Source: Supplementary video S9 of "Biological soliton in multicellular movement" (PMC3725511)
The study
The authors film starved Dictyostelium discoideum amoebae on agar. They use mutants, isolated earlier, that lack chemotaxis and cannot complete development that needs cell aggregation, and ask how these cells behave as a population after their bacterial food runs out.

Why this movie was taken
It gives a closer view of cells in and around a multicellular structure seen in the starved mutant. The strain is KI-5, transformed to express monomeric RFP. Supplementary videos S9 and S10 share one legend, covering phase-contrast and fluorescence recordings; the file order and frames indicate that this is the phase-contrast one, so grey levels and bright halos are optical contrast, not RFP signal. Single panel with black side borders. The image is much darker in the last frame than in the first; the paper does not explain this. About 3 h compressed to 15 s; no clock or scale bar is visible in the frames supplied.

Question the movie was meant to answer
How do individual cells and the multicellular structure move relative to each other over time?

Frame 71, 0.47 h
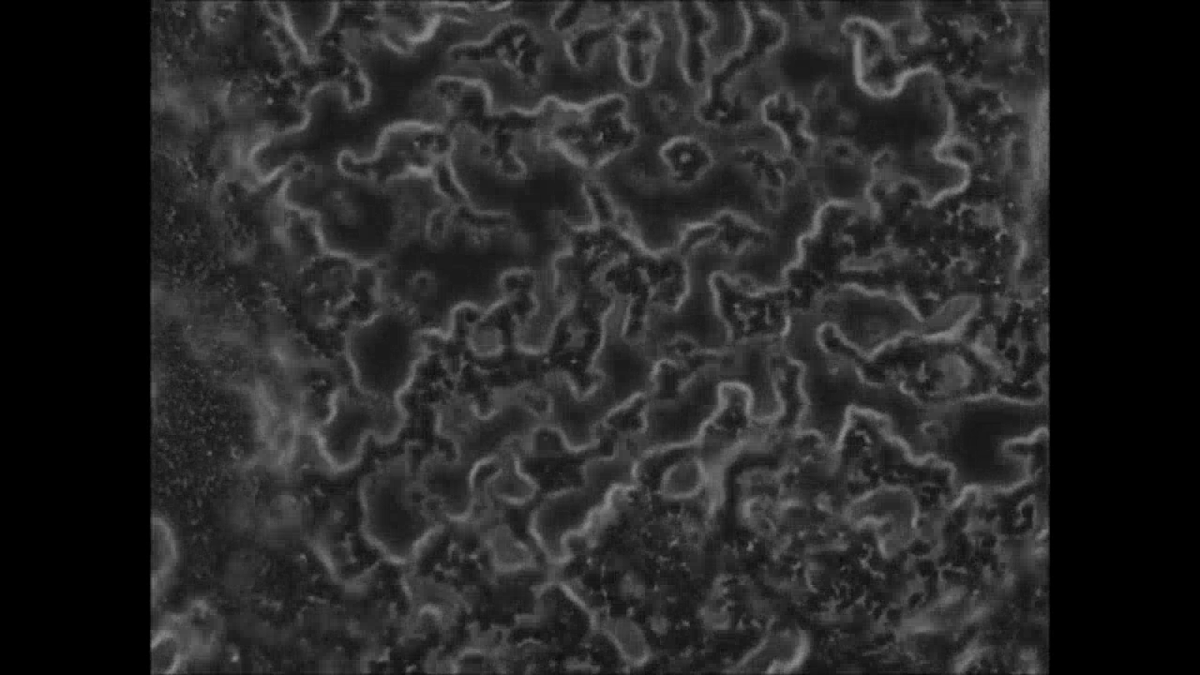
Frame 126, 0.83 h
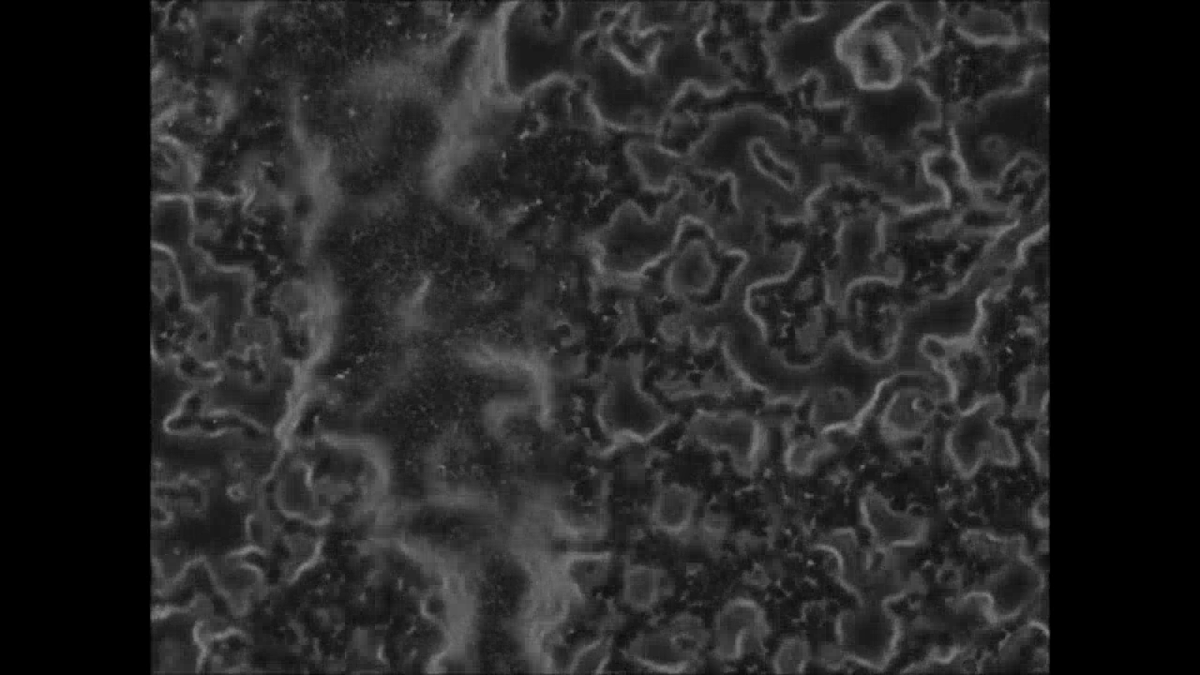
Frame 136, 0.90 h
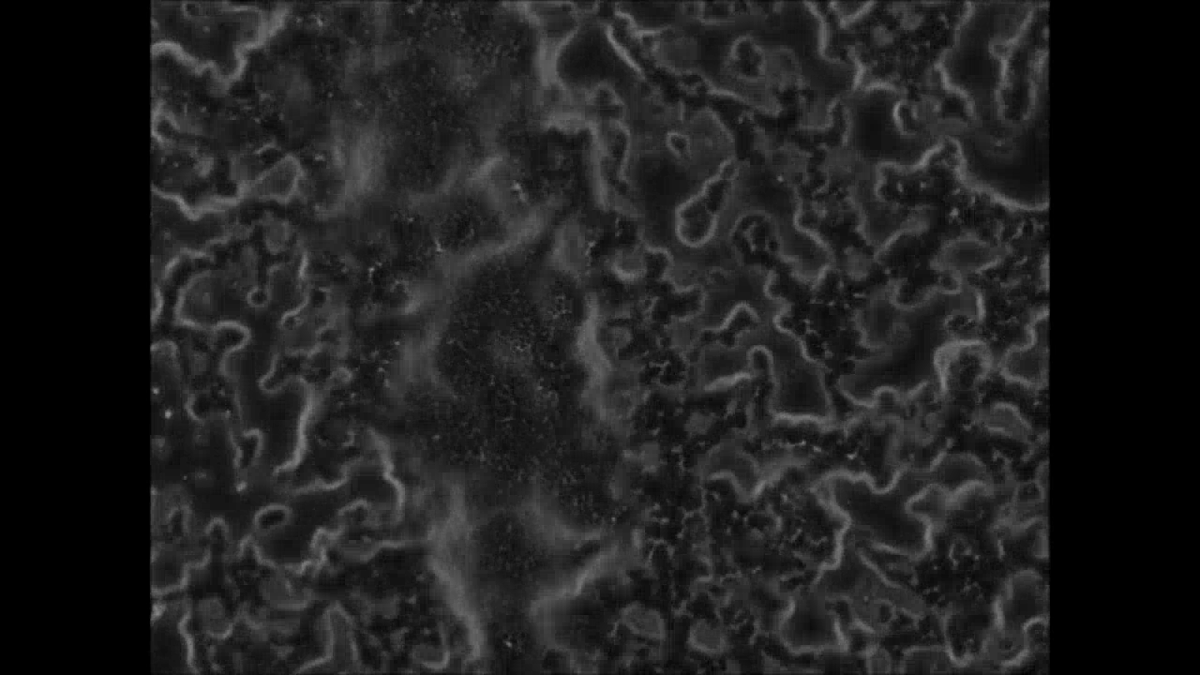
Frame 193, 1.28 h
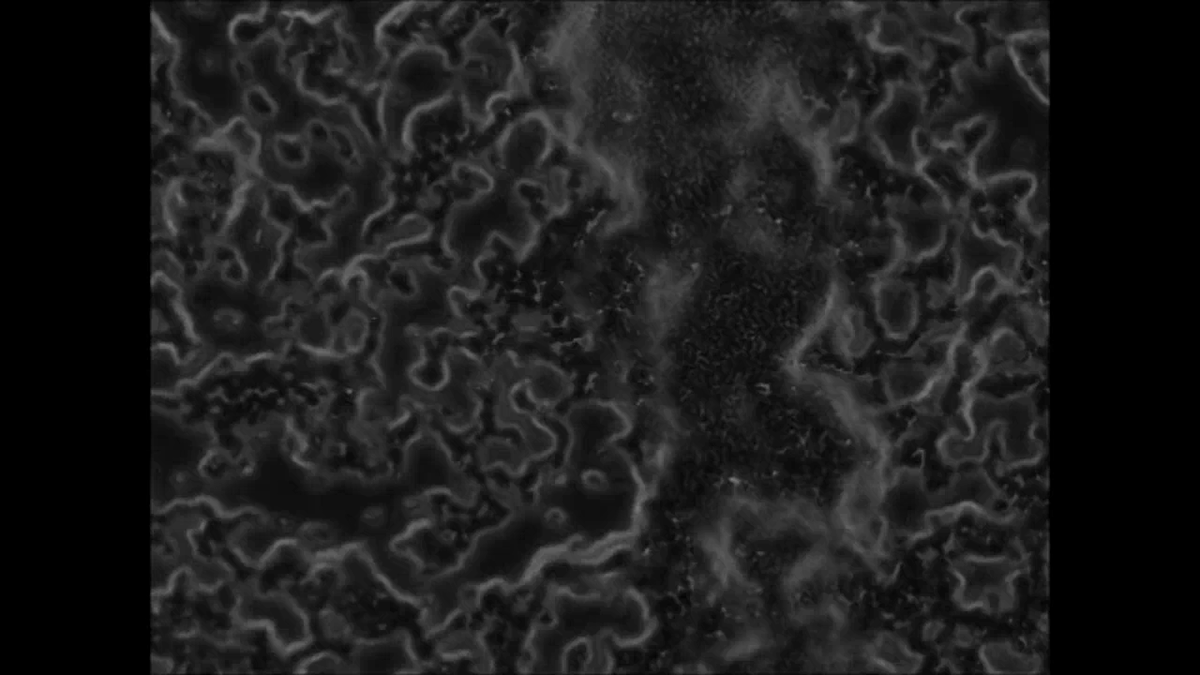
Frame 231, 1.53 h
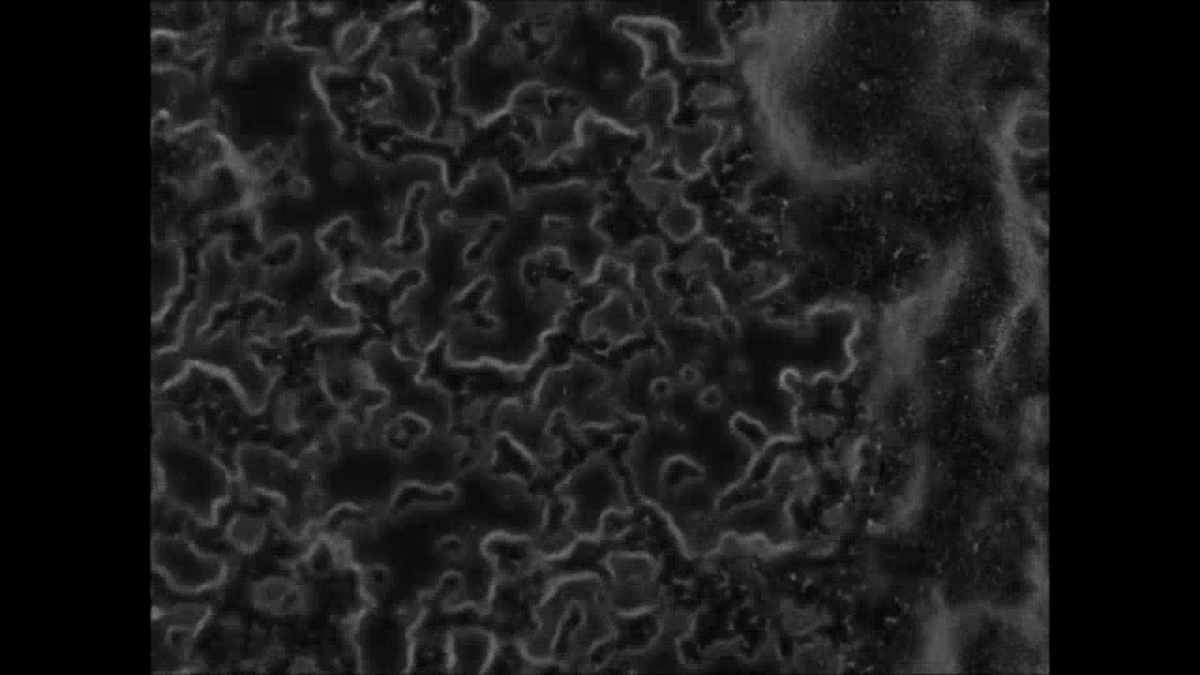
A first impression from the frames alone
A travelling band keeps its form while cells join in front and drop out behind, in a strain without chemotaxis. Seen: the dense band crosses the field with front and rear moving the same way and about constant width from 0.90 to 1.28 h. Loose amoebae and bare patches vanish under the front without heaping up, and similar chains reappear behind. From the matching RFP recording used in the notes: cells in the band move with it but more slowly than it does, one cell was taken up near 0.95 h and another was left behind by about 1.15 h. Inference: the band is a moving state of the population with recruitment roughly balanced by loss, unlike a slug that keeps its cells. The size of the lag is unsettled: my notes give about four fifths of band pace in one place and nine tenths in another.

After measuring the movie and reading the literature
Moving amoeba band swaps cells front and rear
A dense band of starved amoebae that cannot follow chemical signals crosses the field at a steady speed and width, slowly taking in some cells at its front and dropping others at its rear, as the source paper itself reports.

Starved Dictyostelium mutants that cannot follow chemical signals still form dense bands that march across a layer of loose amoebae. The first reader saw such a band keep its form while cells joined in front and dropped out behind. The observation holds; the balance inferred from it is not shown by my own counts.

In phase contrast the front and rear move the same way in 9 of 9 strips, at 4.62 and 4.75 px per frame, with median width near 200-230 px until the band begins to leave. The lower part is narrower and partly narrows.

The RFP recording shows the cells. Of 71 tracks in the band, 85% move at over half band speed, while 40 loose tracks have no net drift. Kymographs show loose cells being taken in, and bright cells falling out and resuming a random walk. Automatic counts are weaker: 2 of 11 candidate entries and 4 of 12 exits show the expected speed change. Most estimates put cells behind band pace, but methods disagree: 0.74-0.79 from tracks, 0.96-0.97 from correlation, with no lag not excluded at two settings, and about 0.84-0.90 by mass balance (inference). The reader's four fifths and nine tenths cannot be separated.

Joining and leaving recur in the second RFP movie, S13, by eye, though none of 14 candidate entries there reached half band speed while followed. In S11, the ridge fades where cells ahead were removed and lasts longer on the right flank, but the left flank fades too, so this control is only partial. Labelled cells are denser behind the band than ahead, which speaks against exact balance.

Both refuting outcomes occur in part. Several bright cells stay 40-80 min. One labelled cell in S10 stayed in place while the band went over it, then crawled on; a weaker case is in S13.

The source paper reports the finding outright: passive incorporation, cells left behind, comparable hand counts (17/17, 17/20, 18/20) and a dynamically stabilised structure, with Fig. 3b showing this experiment. A 2020 eLife study of KI cells found bands faster than their cells in all ten bands, with assembly in front and disassembly behind, and tied this to contact following. The cause was not tested here. What remains beyond print is one clear and one weaker overrun cell.

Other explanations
1. A slug-like group keeping its cells. For: several bright cells follow the band for 100-200 frames; correlation v/V 0.96-0.97, with no lag not excluded at two settings. Against: cells seen entering and leaving in 2 of 2 RFP movies; fading over cleared ground in S11 (confounded by the left flank). Likelihood 0.06.
2. A band passing over loose cells that stay put and re-emerge. For: 1 clear cell in S10 and 1 weaker in S13; v/V below 0.2 in 6% of 71 tracks in S10 and 9 of 59 in S13. Against: 85% of 71 and 35 of 59 tracks move at over half band speed. Likelihood as main mechanism 0.01; as a minority event about 0.6.
3. A phase wave of density or focus with little transport. Against: labelled cells travel hundreds of px with the band. Likelihood below 0.01.
4. Stage drift or display artefact. Against: no net drift ahead or behind while band cells move. Likelihood below 0.01.

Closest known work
PMC3725511 (source, opened): same finding, same recording, including comparable gain and loss.
PMC7213982 (Hayakawa et al., eLife 2020, opened): nearest other paper. KI mutant cells; 35 tracks; band faster than its cells in all 10 bands; assembled at the front, disassembled at the back; about 1120 s to cross; contact following locomotion. Differs: cells between agar and glass, and a shorter stay than the 40-80 min seen by eye for several bright cells here.
PMC13710842 (Nat Commun 2026, opened at passages): KI bands as spiral arms moving through disordered cells; differs by chirality and cell supply.
Four searches found nothing closer. Left as new: only the overrun cells (1 clear, 1 weaker).

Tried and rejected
First tracker gave broken tracks; replaced by a two-velocity tracker. Bright-weighted correlation differed between lags 6 and 12; redone with clipping; a larger version returned no output. Texture matching failed in S9 (zero displacement at lag 1, 0.6 px/frame at lags 3-5) and in S8 (almost no matched blocks while packed), so it counts neither way. Two overrun candidates in S10 (x about 740 and 400) lost their signal under the band. Automatic entry and exit counts are too error-prone to prove balance, so the interpretation was lowered from supported to partly supported on re-checking.

